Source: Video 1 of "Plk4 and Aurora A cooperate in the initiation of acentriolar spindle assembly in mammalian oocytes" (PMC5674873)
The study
The authors inhibit protein kinases, with drugs, drug-resistant mutants and dominant-negative forms, in mouse oocytes resuming meiosis I, which have no centrioles, and film microtubules and chromosomes.

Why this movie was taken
It tests the kinase Plk4. Germinal vesicle-stage oocytes were injected with mRNAs for EGFP-EB3 (growing microtubules; green at left, inverted gray alone at right) and histone H2B-mRFP (chromosomes, red). Four rows, one condition each: control; centrinone (a Plk4 inhibitor, 5 µM); an unlabelled row, probably centrinone plus centrinone-resistant Plk4 G95R, judging from the matching figure; and Plk4DeltaKinase (a Plk4 variant reported earlier to act as a dominant negative in mouse embryos). Spinning disk confocal, stacks of 20 planes 3 µm apart, every 15 min. The clock is hours:minutes from nuclear envelope breakdown (00:00, when EB3 signal is first seen inside the nucleus) and runs to 04:00. No scale bar is visible.

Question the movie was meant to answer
Does interfering with Plk4 change when, where or how much microtubules grow after nuclear envelope breakdown, and does the resistant Plk4 alter the effect of the drug?

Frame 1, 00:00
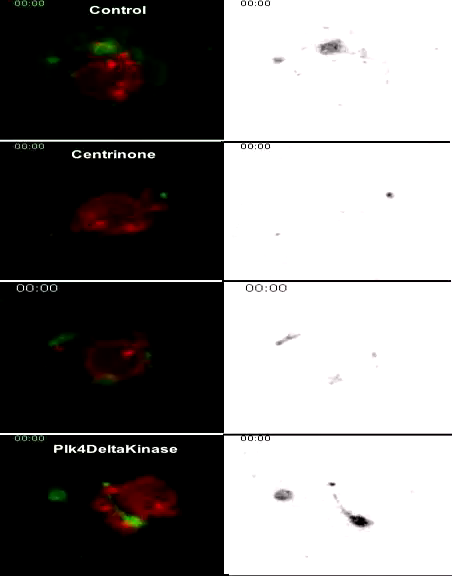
A mouse oocyte resuming meiosis I must build a spindle without centrioles. In other work, microtubules come first from acentriolar microtubule-organizing centres (MTOCs), clumps of pericentriolar material carrying γ-tubulin, and then also form around the chromosomes. Ran-GTP made at chromatin helps release assembly factors, although its gradient is dispensable for the first meiotic spindle (PMC2556383). MTOCs stretch and fragment around envelope breakdown (PMC4501430), and the microtubule mass eventually becomes bipolar. Plk4, best known for centriole duplication, may help switch on nucleation here. The drug and the kinase-deficient variant test this, and the presumed resistant Plk4 asks whether the drug acts through Plk4.

At envelope breakdown, all four oocytes concentrate growing microtubule ends at a few foci beside the chromosomes or farther out in the cytoplasm, so these are probably MTOCs. The chromosomes still occupy a nucleus-sized territory, ring-like in the third oocyte, with no obvious microtubule array among them. The control has one large perinuclear focus and a smaller distant one. The centrinone oocyte shows only small compact dots, whereas the third has an elongated focus and fainter patches at the chromatin edge. The Plk4DeltaKinase oocyte has a strong focus against the chromatin, trailing a strand toward a small spot, and a separate round focus out in the cytoplasm, so it is not short of growing ends at the start. With one oocyte per condition, MTOC size and EB3 expression could explain these differences.

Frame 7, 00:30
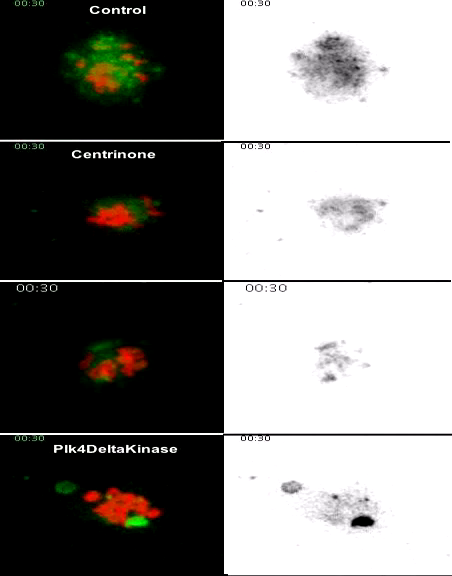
The control oocyte moves from nucleating at a few foci to growing microtubules throughout the chromosome region. By 00:15 smaller foci surround the chromosomes with faint EB3 signal between them; the distant focus is probably among those now at their edge. By 00:30 a roughly spherical mass without clear poles has formed, still densest in places at the old large focus, and chromosomes have begun to separate from a remaining central clump. MTOC fragments and chromatin-driven nucleation probably both contribute, but EB3 alone cannot separate them.

The centrinone oocyte lags, with scattered specks and a short streak at 00:15, then a thinner mesh around clustered chromosomes, covering about a third of the control's area at 00:30. Microtubule growth is therefore delayed or weakened, not abolished. The Plk4DeltaKinase oocyte keeps its intense focus compact and gains only a sparse haze of growing ends, so a strong MTOC has not yielded a control-like array; its dispersal may be impaired. The presumed resistant-Plk4 oocyte draws its foci to the chromosomes but remains patchy, with even less total EB3 signal than under centrinone alone, so no rescue is evident yet. Chromosomes condense into distinct bodies or clumps in all four, so this step proceeds despite the weaker microtubule growth.

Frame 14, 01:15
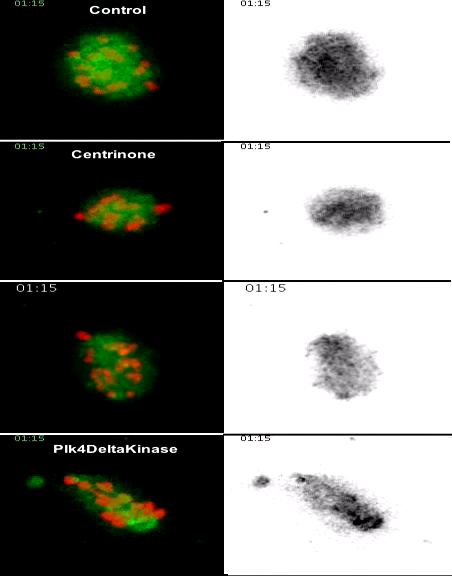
All four oocytes now fill the chromosome region with growing microtubules, so interfering with Plk4 has slowed this build-up rather than prevented it. The control's mass gets denser but stays a broad ball without clear poles, and its chromosomes separate into individual bodies, many near the surface. In other work, forming such an apolar microtubule mass is needed for chromosomes to individualize on time (PMC4501430). The centrinone oocyte's mesh thickens steadily into a smaller, nearly round array of about 60% of the control's area, possibly as nucleation near chromatin catches up, with one chromosome protruding on each of two opposite sides.

The presumed resistant-Plk4 oocyte goes from patches to a broad array by 00:45. By 01:15 it forms an oval about 1.7 times as long as wide, with growing ends enriched at one end and a small dense tip at the other. These caps probably derive from the foci that lay on opposite sides of the chromosomes at 00:30, so the oval may follow MTOC placement. It remains fainter than the control, and because centrinone alone also recovers, this is not clear evidence of rescue.

The Plk4DeltaKinase oocyte's focus stays compact through 00:45, then loosens as a lopsided array about 2.4 times as long as wide forms, densest at that focus, with chromosomes strung along it. MTOC dispersal is therefore delayed rather than blocked. The early elongation probably reflects the uneven MTOC placement, not completed bipolarity. Its separate distant focus drifts a little closer until 00:45, then retreats.

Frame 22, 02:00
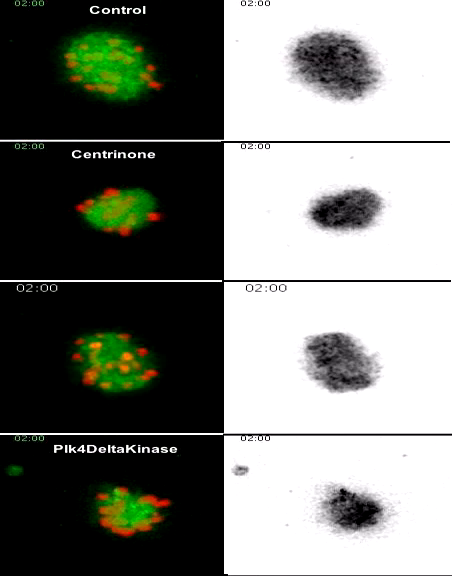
The Plk4DeltaKinase oocyte pulls its lopsided array into a compact ball. The weaker far end gathers into a secondary focus, moves toward the main mass between 01:30 and 01:45, and has nearly merged with it by 02:00, while the strung-out chromosomes collect around the edge. Minus-end-directed motors such as dynein or HSET probably draw MTOCs and microtubules together, though EB3 does not show the motors. This supports the idea that the early elongation was not bipolarity. One distant focus, probably a cytoplasmic MTOC, is not drawn in but keeps moving away, to nearly twice its closest distance from the array, so the inward pull does not reach it.

The centrinone oocyte keeps gaining growing ends until its array looks about as dense as the control's, but it covers only about 55% of the control's area, so the lasting deficit is now more in array size than in density. More of its chromosomes reach the surface.

The presumed resistant-Plk4 oocyte also fills in, with growing ends enriched at one end and, more weakly, at the opposite one from 01:30, and the weaker end strengthening by 02:00. The array stays oval, so this could be early polarity, or simply MTOC material left where it first gathered. The control changes little, remaining broad and without clear poles.

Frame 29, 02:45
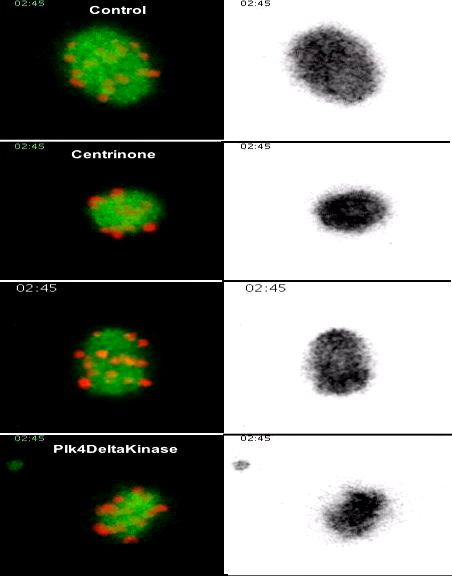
The presumed resistant-Plk4 oocyte gives the clearest hint of a spindle axis. Its two zones of growing ends persist at opposite ends of an array about 1.5 times as long as wide, but the balance has reversed: the end that was weaker until 02:00 is now the broader and denser one. The array lengthens slightly while its width hardly changes. This strengthens my tentative reading of early polarity. Motors such as kinesin-5 probably slide antiparallel microtubules and sort the ends apart. Several chromosomes now lie in an irregular band between these zones, but others remain near both ends, so alignment is incomplete.

The Plk4DeltaKinase oocyte completes its merger by 02:15, then the compact ball lengthens into a lopsided oval by 02:45, about 1.3 times as long as wide and still denser toward one side. Compaction thus gives way to modest elongation, without two clear poles. The distant focus stays outside.

The centrinone oocyte remains a small, dense, nearly round array, with its outer chromosomes gathering on two opposite sides of the rim. The control enlarges slightly without clear poles, so neither Plk4 treatment visibly delays bipolarity relative to it so far.

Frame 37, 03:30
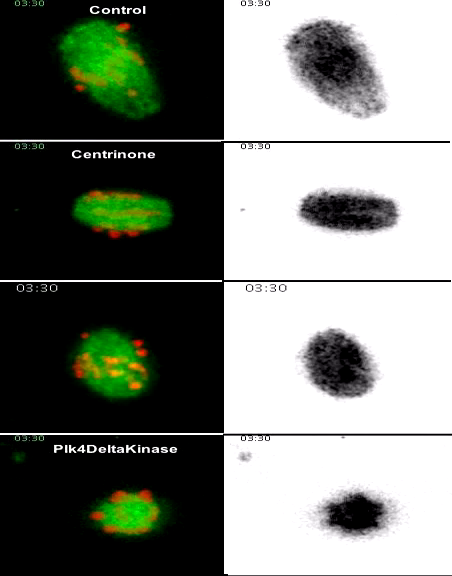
Bipolar elongation takes hold in the control and centrinone oocytes. The control stretches its ball into an egg-shaped array by 03:00 and keeps lengthening to nearly twice its width, while its chromosomes withdraw from the narrower end, where growing ends are sparser. The centrinone oocyte turns from nearly round into a blunt-ended barrel by 03:30, about 1.7 times as long as wide, with growing ends in lengthwise streaks, and chromatin is drawn out along its flanks and axis. In other mouse oocytes, kinesin-5 (KIF11) drives this elongation by sliding antiparallel microtubules (PMC12457643), which would explain both. The slow start under centrinone has therefore not prevented timely elongation, although its spindle remains smaller.

The presumed resistant-Plk4 oocyte evens out its two end zones by 03:15, and by 03:30 its growing ends concentrate toward one side, so those zones were not established poles. The array nevertheless stays about 1.5 times as long as wide, and its chromosomes gather into a tighter, still incomplete belt across it, so some axis persists.

The Plk4DeltaKinase oocyte reverses its modest elongation, remaining a dense, compact mass with chromosomes around its edge. Inward-pulling forces may still dominate, or its microtubules may still be organized from a single centre. In mouse embryos this variant often gives monoastral spindles (PMC3898710), but EB3 shows no single pole here. It now lags clearly behind the other three in establishing an axis.

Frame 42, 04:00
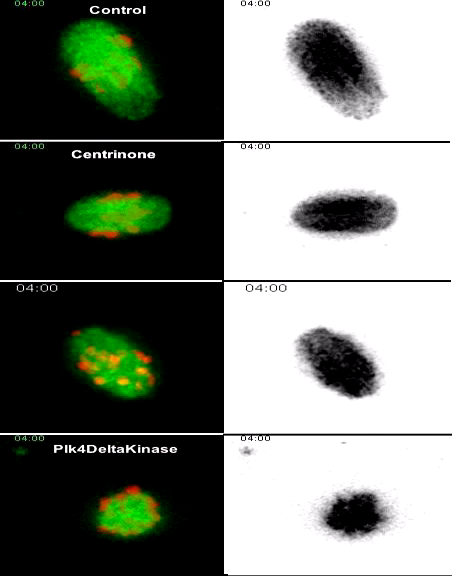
Three of the four oocytes now have a spindle axis. The control and centrinone oocytes gather chromosomes toward mid-spindle: outlying chromosomes move into a still ragged control band, which lies nearer the denser end, while under centrinone the lengthwise chromatin shortens as the barrel's ends taper. Kinetochore attachments and chromokinesins probably drive this congression, though neither is labelled.

The presumed resistant-Plk4 oocyte elongates, mostly by 03:45, as its long axis tilts and growing ends concentrate toward one end. Its chromosome belt widens roughly in step with the lengthening array instead of tightening, and one chromosome stays at the sparser end, so alignment is not complete.

The Plk4DeltaKinase oocyte stays a compact ball rimmed by chromosomes, either because outward sliding still fails to overcome inward pulling or because its microtubules lack a second organizing centre. Its distant focus, fainter since 03:30, never joins.

Over four hours, centrinone mainly delays early microtubule growth, whereas Plk4DeltaKinase mainly impairs dispersal and elongation. Both leave a smaller array, about 65% of the control's area under centrinone and 45% with Plk4DeltaKinase. Rescue by resistant Plk4 remains unclear, and single oocytes cannot exclude natural variation.

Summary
A mouse oocyte builds its first meiotic spindle without centrioles. In other work, MTOCs and chromatin both promote microtubule growth, and motors then sort the microtubules into two poles. At 00:00 all four oocytes have growing ends only at a few foci, probably MTOCs. The control fills its chromosome region by 00:30, stays a broad ball without clear poles past 02:00, elongates from about 03:00, and gathers its chromosomes into a ragged band by 04:00. The centrinone oocyte starts from small dots and a thin mesh, fills in by 01:15 to 02:00 as a small, nearly round array, and forms a smaller barrel by 03:30. The presumed resistant-Plk4 oocyte is the slowest to 00:30, fills in patchily as an oval, enriches growing ends at opposite ends (01:30 to 02:45), and elongates by 03:45 with chromosomes in a loose belt. The Plk4DeltaKinase oocyte begins with a strong focus that disperses late, forms a lopsided array (01:15), draws it into a ball by 02:15, elongates slightly by 02:45, then reverts to a ball rimmed by chromosomes.

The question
The movie answers partly. Interfering with Plk4 is associated with altered early microtubule growth: at 00:30 the centrinone mesh covers about a third of the control's area, and Plk4DeltaKinase growth stays concentrated at one focus. In the study's other movies, three further control oocytes fill their chromosome region by 00:15 to 00:30, while another centrinone oocyte still has almost no array at 00:45, which supports a real delay. Neither treatment abolishes growth, since both arrays are dense by 02:00. Both arrays remain smaller, about half the control's area at 02:00 and 65% (centrinone) or 45% (Plk4DeltaKinase) at 04:00. The centrinone array elongates on time (03:30), whereas the Plk4DeltaKinase array does not (03:30, 04:00), recalling the monoastral spindles this variant causes in mouse embryos (PMC3898710). That failure is less certain, because another control stays a broad oval to 04:00. Whether resistant Plk4 alters the drug's effect is not answered: that row is unlabelled, had less EB3 signal than centrinone alone at 00:30, and centrinone alone also recovers. Single oocytes, different starting foci, no scale bar and unknown EB3 expression limit every comparison. The movie is also stretched sideways about 1.4-fold, so the shapes described here allow for that.

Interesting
1. The Plk4DeltaKinase oocyte has a distant focus, probably a cytoplasmic MTOC, that comes slightly closer until 00:45, then retreats to about twice that distance and fades from 03:30 without joining. The control's smaller distant focus, which starts at a similar distance, seems to be taken in by 00:30, so distance alone is a weak explanation; capture or transport of MTOCs may have failed. Low confidence, from one focus near the edge of the view. Track pericentrin and dynein in many oocytes, with matched starting distances.

2. The centrinone oocyte makes a smaller but more symmetric barrel than the control (03:30, 04:00). Early nucleation may set spindle size while sorting sets shape. The size difference is clear here, its cause uncertain. Measure total tubulin and spindle length across drug doses, and wash the drug out.

3. The control and presumed resistant-Plk4 spindles end with fewer growing ends at one end (04:00). MTOC material may be shared unequally between poles, or one end may lie partly outside the imaged stack. In other work, control oocytes pass briefly through asymmetric spindles as they become bipolar, and when MTOC fragmentation is blocked the weaker pole can lack MTOCs (PMC4501430). Moderate confidence in the asymmetry, low in its cause. Image γ-tubulin and pericentrin in deeper stacks, and follow whether the poles equalise by metaphase.

